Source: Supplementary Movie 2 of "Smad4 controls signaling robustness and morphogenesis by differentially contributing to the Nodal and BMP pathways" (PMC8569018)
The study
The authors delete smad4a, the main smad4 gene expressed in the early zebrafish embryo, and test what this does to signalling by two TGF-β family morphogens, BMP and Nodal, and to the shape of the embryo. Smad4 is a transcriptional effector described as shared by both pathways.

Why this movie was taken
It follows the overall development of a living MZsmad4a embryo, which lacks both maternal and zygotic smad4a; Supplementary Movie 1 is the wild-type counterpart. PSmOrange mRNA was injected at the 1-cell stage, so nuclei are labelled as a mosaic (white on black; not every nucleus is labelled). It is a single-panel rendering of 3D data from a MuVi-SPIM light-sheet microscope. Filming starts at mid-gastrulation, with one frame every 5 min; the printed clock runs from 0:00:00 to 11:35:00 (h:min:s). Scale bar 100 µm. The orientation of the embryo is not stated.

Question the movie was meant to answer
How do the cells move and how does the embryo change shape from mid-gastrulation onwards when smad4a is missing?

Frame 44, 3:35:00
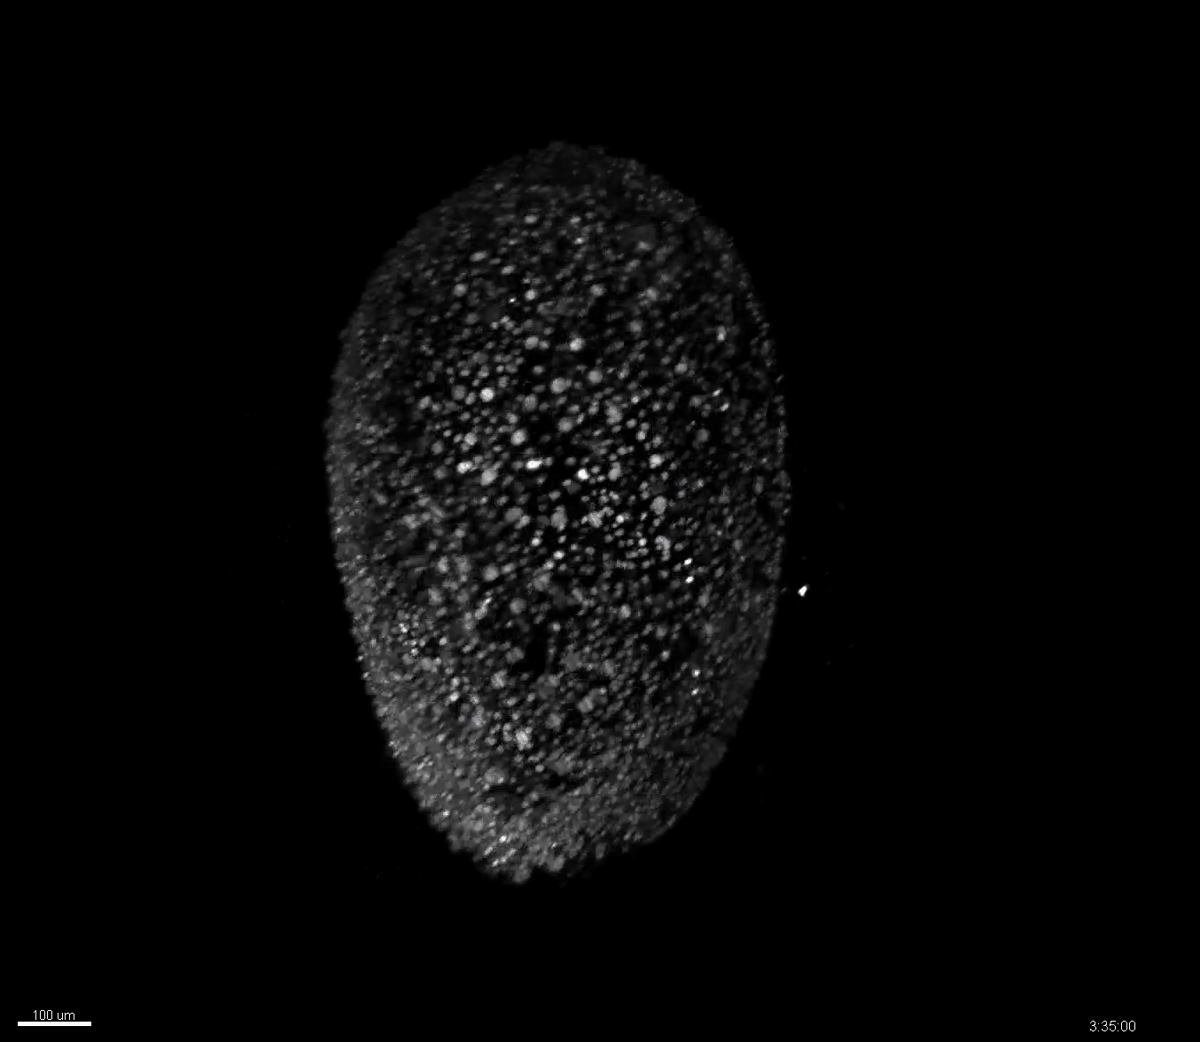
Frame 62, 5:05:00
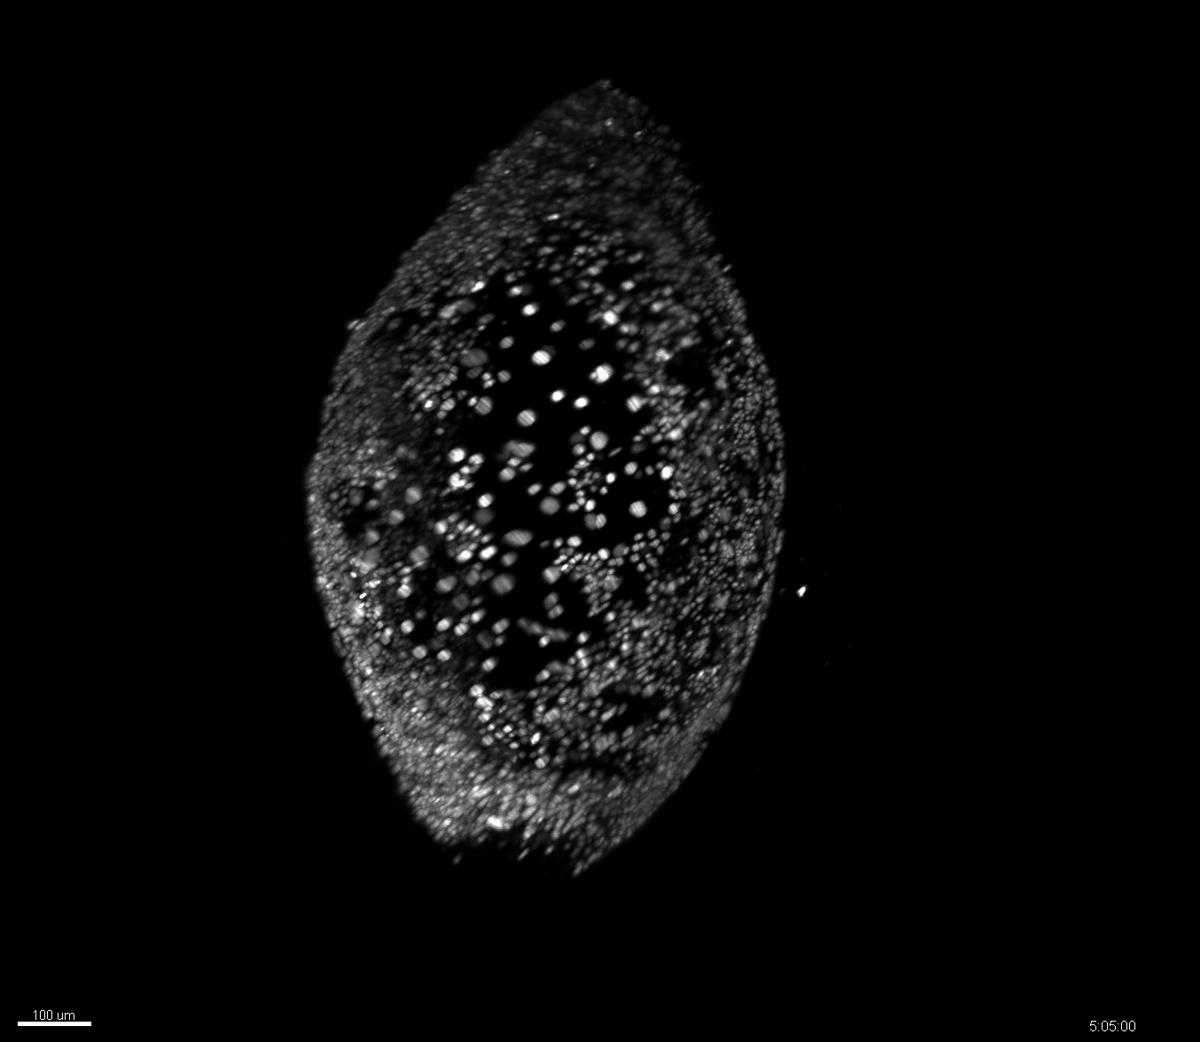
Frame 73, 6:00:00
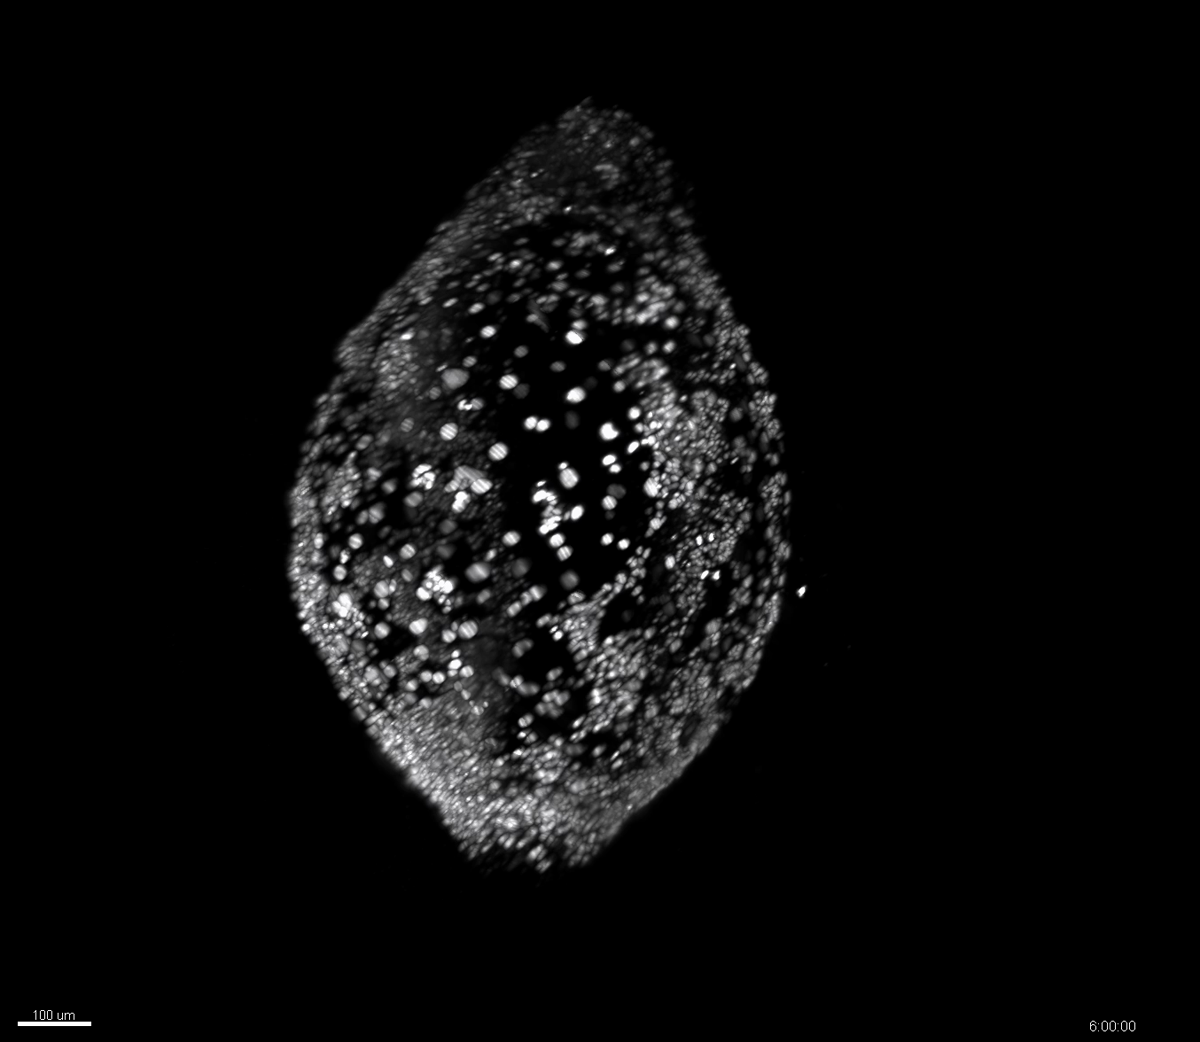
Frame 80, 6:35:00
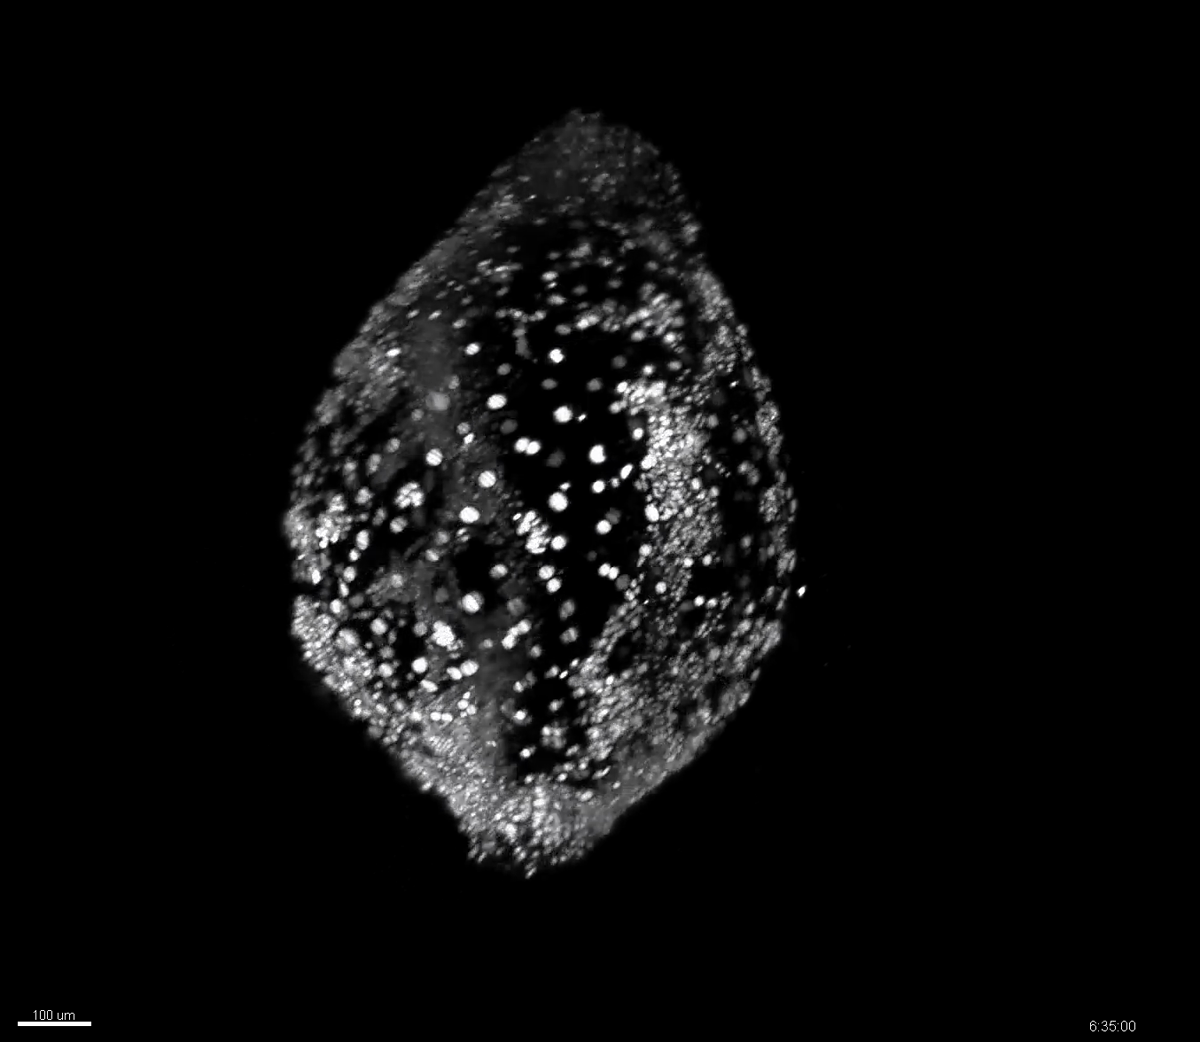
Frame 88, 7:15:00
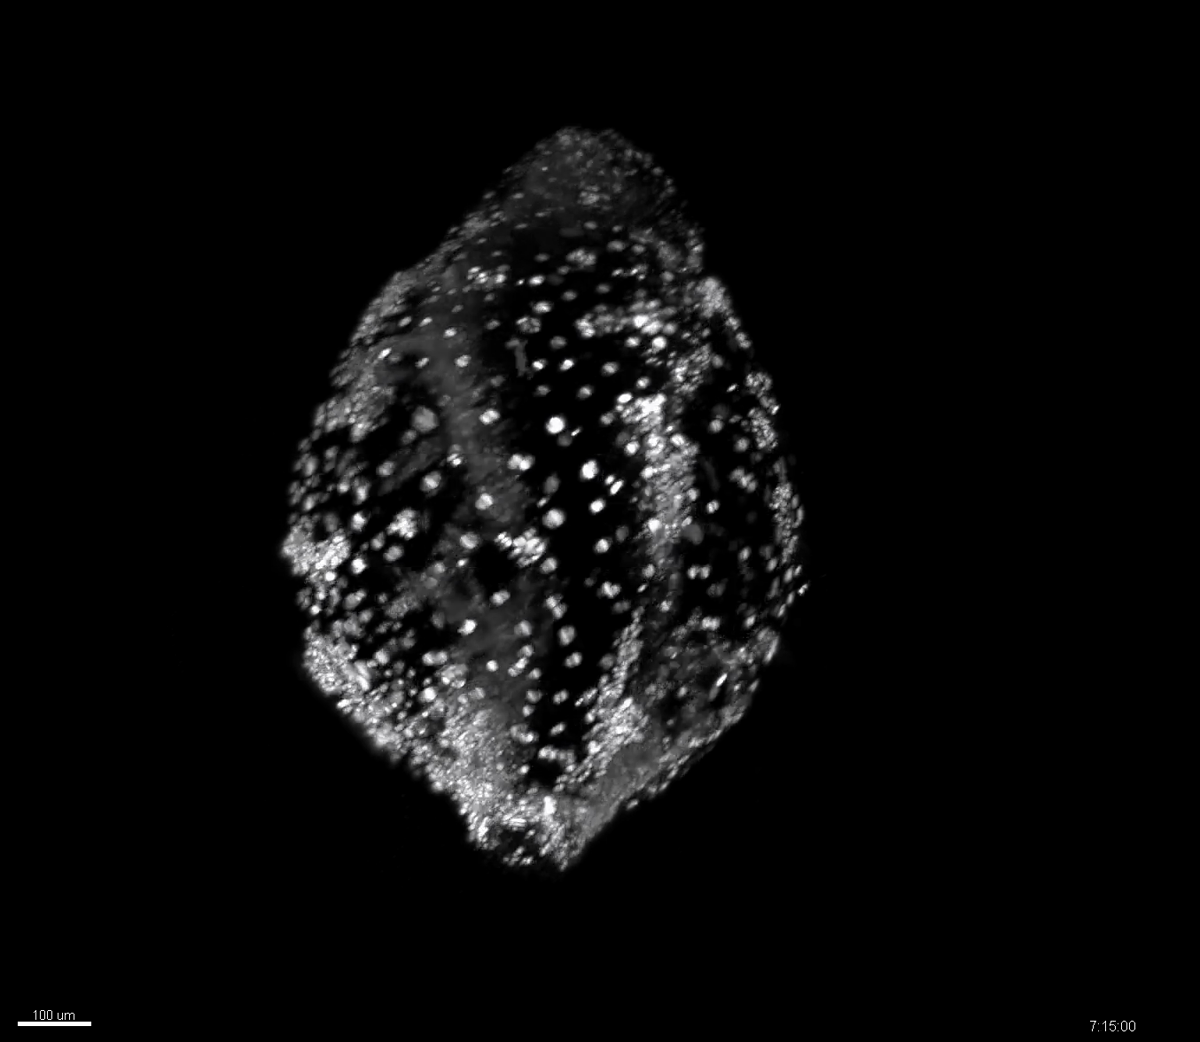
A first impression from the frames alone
Clearing of the yolk face resembles dewetting: separate holes open, merge, leave cords, and the cords shrink into islands. Seen: gaps among small nuclei open at two or more places by about 3:55 (one nearer each end), widen and merge by about 4:20-4:35. They leave bridges that narrow to a strand by 6:00 and a thin cord by 7:15, which shortens into a clump by 7:40. Wild-type deep cells also leave the face beside the axis, but convergence alone predicts an edge receding toward the axis rather than several holes. Inference: cell-cell cohesion exceeds adhesion to yolk and cover, so the sheet ruptures and coarsens like a liquid film. Some narrowing at 7:15-7:25 came from near and far tissues separating in projection.

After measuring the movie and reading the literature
Ventral cell sheet parts sideways, strands bead up
In one zebrafish embryo lacking smad4a, the cell layer over one face of the yolk, probably the belly side, opens at several places mainly by cells parting sideways, and leftover strands later shrink into clumps of the kind the authors reported; whether this is tearing or droplet-like dewetting cannot be settled from this movie.

What could not be tested comes first. There is one live mutant embryo, no view of the wild-type ventral face, no measure of adhesion and no 3D tracking. The test that would best separate tearing from dewetting, motion relative to the covering layer, was run and is inconclusive.

The described sequence is real. Gaps among the small nuclei appear at about 3:25-3:35, are clearly separate by 3:55 and fuse between 4:15 and 4:40 depending on threshold. Detected nuclei fall 5% overall and 13% in the central face meanwhile, too little to account for the gaps. The one isolated strand measured shortens by roughly 40% between about 5:20 and 6:55. The later cord step is partly a viewing effect, because the embryo turns at 7:15-7:25.

In the image frame, cells on opposite sides of the holes part sideways. Lateral opening exceeded head-tail opening in 14 of 14 comparisons over two holes, and head-tail opening was zero or negative in 13 of 14. Unholed vegetal sheet behaved alike in 6 of 6. Synthetic warps show the method would have seen radial opening. Published wild-type maps show the same sideways expansion of the ventral hemisphere, so convergence need not give a single receding edge when seen from the ventral side.

However, the covering layer is itself widening and shortening. Relative to it, both holes open along both axes, somewhat more than the vegetal control, although most intervals reach zero. Earlier noisier estimates point the same way. This speaks against a pure-stretch reading, and I no longer treat the image-frame flow as evidence that dewetting is absent.

My view is that a sheet already stretched sideways ruptures at weak spots, with remnants rounding up. Cohesive retraction may contribute to opening as well as rounding. The pull, the cohesion and any dependence on Smad4a are inferred. Nor can I say the wild-type ventral face clears differently: the wild-type movie shows one edge beside the axis, and the gap counter also fires there.

The authors already report ventral clusters from cells that failed to move dorsally, shown in Fig. 6a. Fig. 7 and Supplementary Figs 6-8 show no live opening stage. BMP-inhibited killifish also leave cell islands, and cultured muscle sheets pass from holes to clusters. What is left as new is the route in this embryo. Tracking deep and covering cells in 3D, in wild type and bmp2b mutants, would decide it.

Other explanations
1. Dewetting or cohesive retraction drives opening, within a stretched sheet: about 25%. For: several holes, bridges, strand rounding, positive opening on both axes in the cover frame. Against: no head-tail recession in the image frame in 13 of 14; cover-frame intervals mostly include zero. Test needed: clean 3D tracks of deep, EVL and yolk nuclei; not possible here.
2. Ordinary ventral clearing, patchy through mosaic label: about 15%. For: wild-type ventral face never shown; hole counter also fires in wild type. Against: large dark gaps and strands lasting hours.
3. Cell loss or label loss: about 3%. Nuclei fall 5-13% while gaps open; overall signal rises.
4. Projection artefact: about 2% for holes; explains part of the cord step at frames 88-90.

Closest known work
Nearest: PMC8569018 (source, opened), same embryo, ventral clusters reported as failed dorsal migration. Left as new: the route by separate gaps, bridges and a shrinking strand, and the direction of flow.
PMC3907431 (opened): BMP inhibition in killifish leaves sox3-positive "cell islands", attributed to weak convergence and a lost adhesion gradient. Same: low BMP, isolated islands. Differs: species, delayed epiboly, opening not followed.
PMC8481280 (opened): wild-type zebrafish ventral medial-lateral expansion. Same stretch direction; no mutant, no holes.
PMC10008632 (opened): cultured smooth-muscle sheets, holes then active dewetting into clusters. Same sequence; in vitro.
von der Hardt 2007, Myers 2002: seen only as cited in PMC3907431, not opened.

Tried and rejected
Hole counting as mutant-versus-wild-type test: threshold-dependent, fires in wild type. Ring velocity relative to in-hole EVL (lower: left 5.1, right 1.5, up 1.3, down -0.2 px/frame; upper: 4.3, 1.0, 1.3, -0.2): EVL translation noisy, though its positive head-tail sum agrees with a check. Deep-minus-EVL linear fit: EVL contaminated in dense areas. EVL strain at frames 49-52: only 17 links, unusable. Whole-image PIV 44-49: dominated by rolling and elongation. Automatic cord width: contaminated. Earlier claim that absent image-frame head-tail recession argues decisively against dewetting: withdrawn after checks.

